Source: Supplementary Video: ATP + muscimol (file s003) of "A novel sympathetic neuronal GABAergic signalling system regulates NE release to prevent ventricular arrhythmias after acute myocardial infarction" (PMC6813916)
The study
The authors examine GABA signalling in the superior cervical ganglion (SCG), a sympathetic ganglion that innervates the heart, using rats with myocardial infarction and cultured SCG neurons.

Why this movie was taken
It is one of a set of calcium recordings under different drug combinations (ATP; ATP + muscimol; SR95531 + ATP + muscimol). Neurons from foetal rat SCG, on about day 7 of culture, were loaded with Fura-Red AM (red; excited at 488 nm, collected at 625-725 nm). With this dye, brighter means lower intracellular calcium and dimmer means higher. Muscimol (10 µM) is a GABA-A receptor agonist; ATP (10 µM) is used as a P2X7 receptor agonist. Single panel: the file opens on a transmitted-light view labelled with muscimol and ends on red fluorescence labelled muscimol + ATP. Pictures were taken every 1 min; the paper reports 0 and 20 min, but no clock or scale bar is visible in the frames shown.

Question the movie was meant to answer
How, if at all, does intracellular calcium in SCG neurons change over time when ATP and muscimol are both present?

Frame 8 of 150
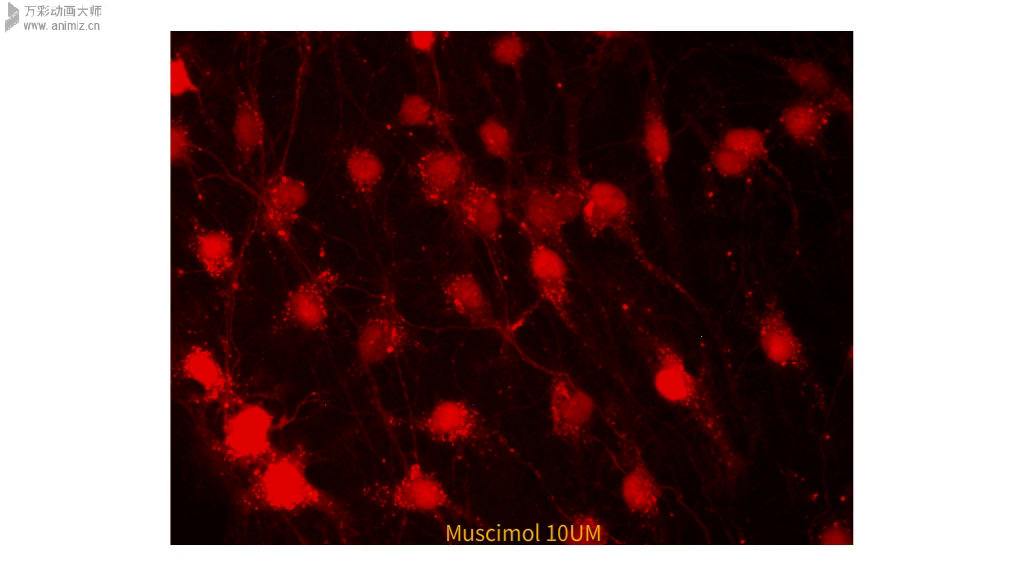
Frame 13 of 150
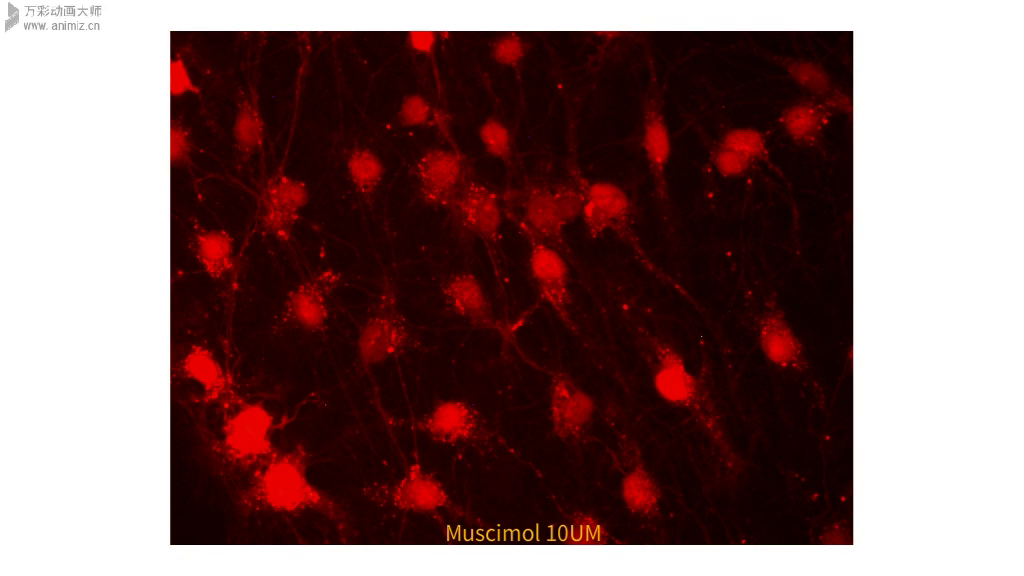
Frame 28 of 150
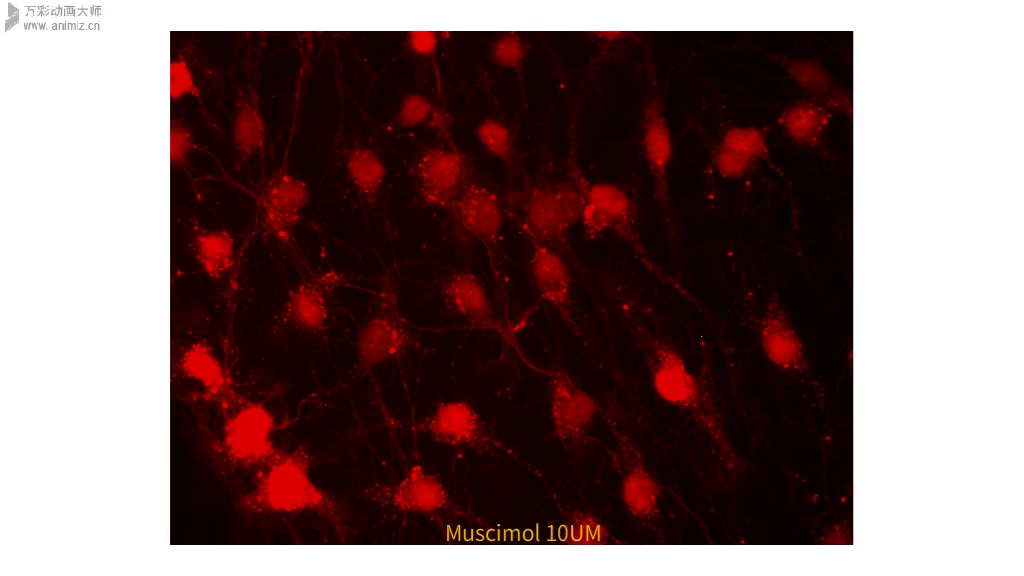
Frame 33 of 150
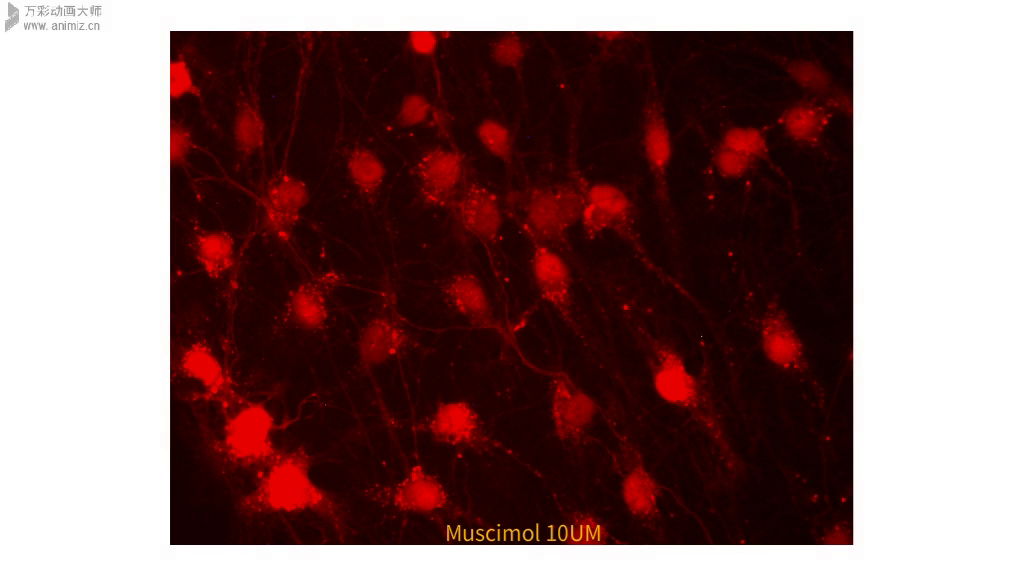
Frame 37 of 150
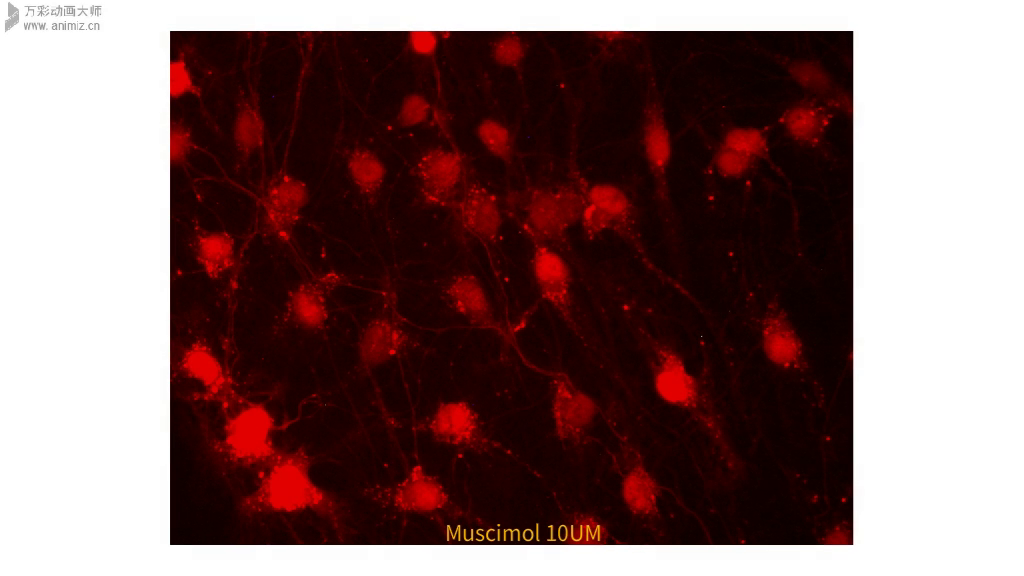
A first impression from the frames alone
Separated neurons raise calcium in the same image under muscimol alone. Seen: at frame 22 several non-adjacent somata are dimmer than at 17 while cells between them hold, and by 26 they have regained signal. Puncta stay visible in the dimmed cells. Inference: a shared network input, a synaptically coupled subset, or GABA-A depolarisation in neurons with high internal chloride. Sympathetic neurons can form cholinergic synapses in culture (established knowledge). A purely silencing action of muscimol would not predict this.

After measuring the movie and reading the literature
Scattered neurons share a brief calcium rise
In one dish of rat sympathetic neurons labelled as bathed in muscimol alone, 8 of 21 measurable cells dimmed in the same snapshot and recovered, a sign of a brief calcium rise, but with no drug-free recording the movie cannot say whether the drug, the handling or the cells' own activity caused it.

What cannot be tested comes first: there is no drug-free baseline, no addition time and no matched blocker dish, so no cause can be shown.

The first reader was right about what is seen. The film is a slide show; the muscimol section has eight pictures, each held for several frames. In the third, 8 of 21 measurable somata lose 15-51% of their Fura-Red signal while neighbours hold; stricter tests give 6 of 21. Seven of the eight are back in the next picture. Fura-Red dims as calcium rises, so this reads as a calcium rise. Focus differs between pictures, but this one is slightly sharper than its neighbours, puncta hold, drift is small and the dimmed cells are scattered. Six very bright cells near the display ceiling were left out.

The grouping exceeds chance within this field: 8, 3, 1, then none, p at most 0.004. It is one episode in one dish, and 'together' means one snapshot per minute.

Over three pictures 11 of 21 cells dip, 10 of them in only one picture. Following the same cells on, dips return at frames 49-69, after the ATP label, in up to four cells per picture and including five of the eleven; then there are none in 17 pictures. Two bouts, one per labelled phase, suit a response to drug or handling rather than steady spontaneous bursting. But ATP may explain the second, and the late dye is dim.

The literature makes a drug effect ordinary: 10 uM GABA depolarises cultured rat SCG neurons and releases noradrenaline (PMC4233321). Against it, 0 of 21 cells respond in the first two muscimol-labelled pictures, although that depolarisation is instantaneous. A cholinergic burst remains nearly as likely (PMC6999876), despite the cells being only about a week old. Under SR95531, 0 of 10 cells dip in 13 pictures, but three are near maximum brightness and the culture is sparse. The ATP film has no usable baseline.

The paper does not report this: Fig 1B-C gives only 0 and 20 min and a bar graph, and Fig 6 draws only an inhibitory role. The event does not refute its 20-min result; it shows calcium is not flat under the muscimol label, so the choice of baseline picture matters for single cells. I place it as a new case of a known kind: transients about 93%, excitatory GABA-A about 40%, spontaneous burst about 35%, handling about 18%. Fast imaging with a drug-free baseline, vehicle, then muscimol with SR95531 or hexamethonium in one dense culture would settle it.

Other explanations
(1) Spontaneous cholinergic burst of a connected subset, about 35%. For: dense neurite net, scattered cells in one picture; cultured sympathetic neurons show nicotinic bursts (PMC6999876). Against: that paper puts synapse formation at 2 weeks or longer, versus about day 7 here; no grouped dips in 17 late pictures, although 1-min sampling, weaker dye and the drugs present could hide or stop them. (2) Handling, flow or light at solution change, about 18%. For: the two bouts lie in the first part of each labelled phase. Against: no picture shift at the first bout; no dips in s004 after muscimol was added to SR95531, a sparse culture. (3) Focus, drift, display scaling, bleaching or compression, about 5%: focus varies, but stable neighbours, puncta and recovery argue against it. (4) Chance coincidence of independent transients, about 2%: p = 0.0001-0.004, one field. A later silencing by muscimol is not contradicted, since dips stop by frame 33.

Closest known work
Nearest, opened: PMC4233321: 10 uM GABA depolarises cultured rat SCG neurons, depends on chloride, fades during exposure and comes with noradrenaline release. Same: cell type, dose, excitatory GABA action. Differs: GABA not muscimol, voltage and release not calcium, no multi-cell timing. PMC6999876 (opened): spontaneous cholinergic activity and bursts in cultured sympathetic neurons; single-neuron patch clamp of postnatal cells at 14 days, no muscimol or calcium images. PMC4585864 (opened): rat SCG cultures, about -57 mV at day 7; cites over 60% connected neurons in NGF. PMC4823314 (opened): GABA inhibits transmission in intact adult rat SCG. PMC10597664 (opened): no GABA. PMC4501047 (listing only): foetal rat DRG GABA action shifts near term. Left as new: only the multi-cell, per-picture calcium pattern in one field; I found no such record in searches 14, 15, 17, 18, 25, 26, 30, 31, 35.

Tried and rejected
Plain median normalisation over 35 spots distorted the frame-22 picture (6 dips, 23 false rises); replaced by 21 unsaturated somata normalised to the less-dimmed two thirds, then checked without normalisation (6/21). Registration of s002 fails around frames 97-128, so its changes there were discarded. Spatial clustering tested, not found. One apparent event at frames 42-45 is a slow decline and vanishes at 0.85. Claim that cells fire once only was narrowed: 5 of 11 dip again after the ATP label. The injected-dip control in s004 does not test for a display ceiling.

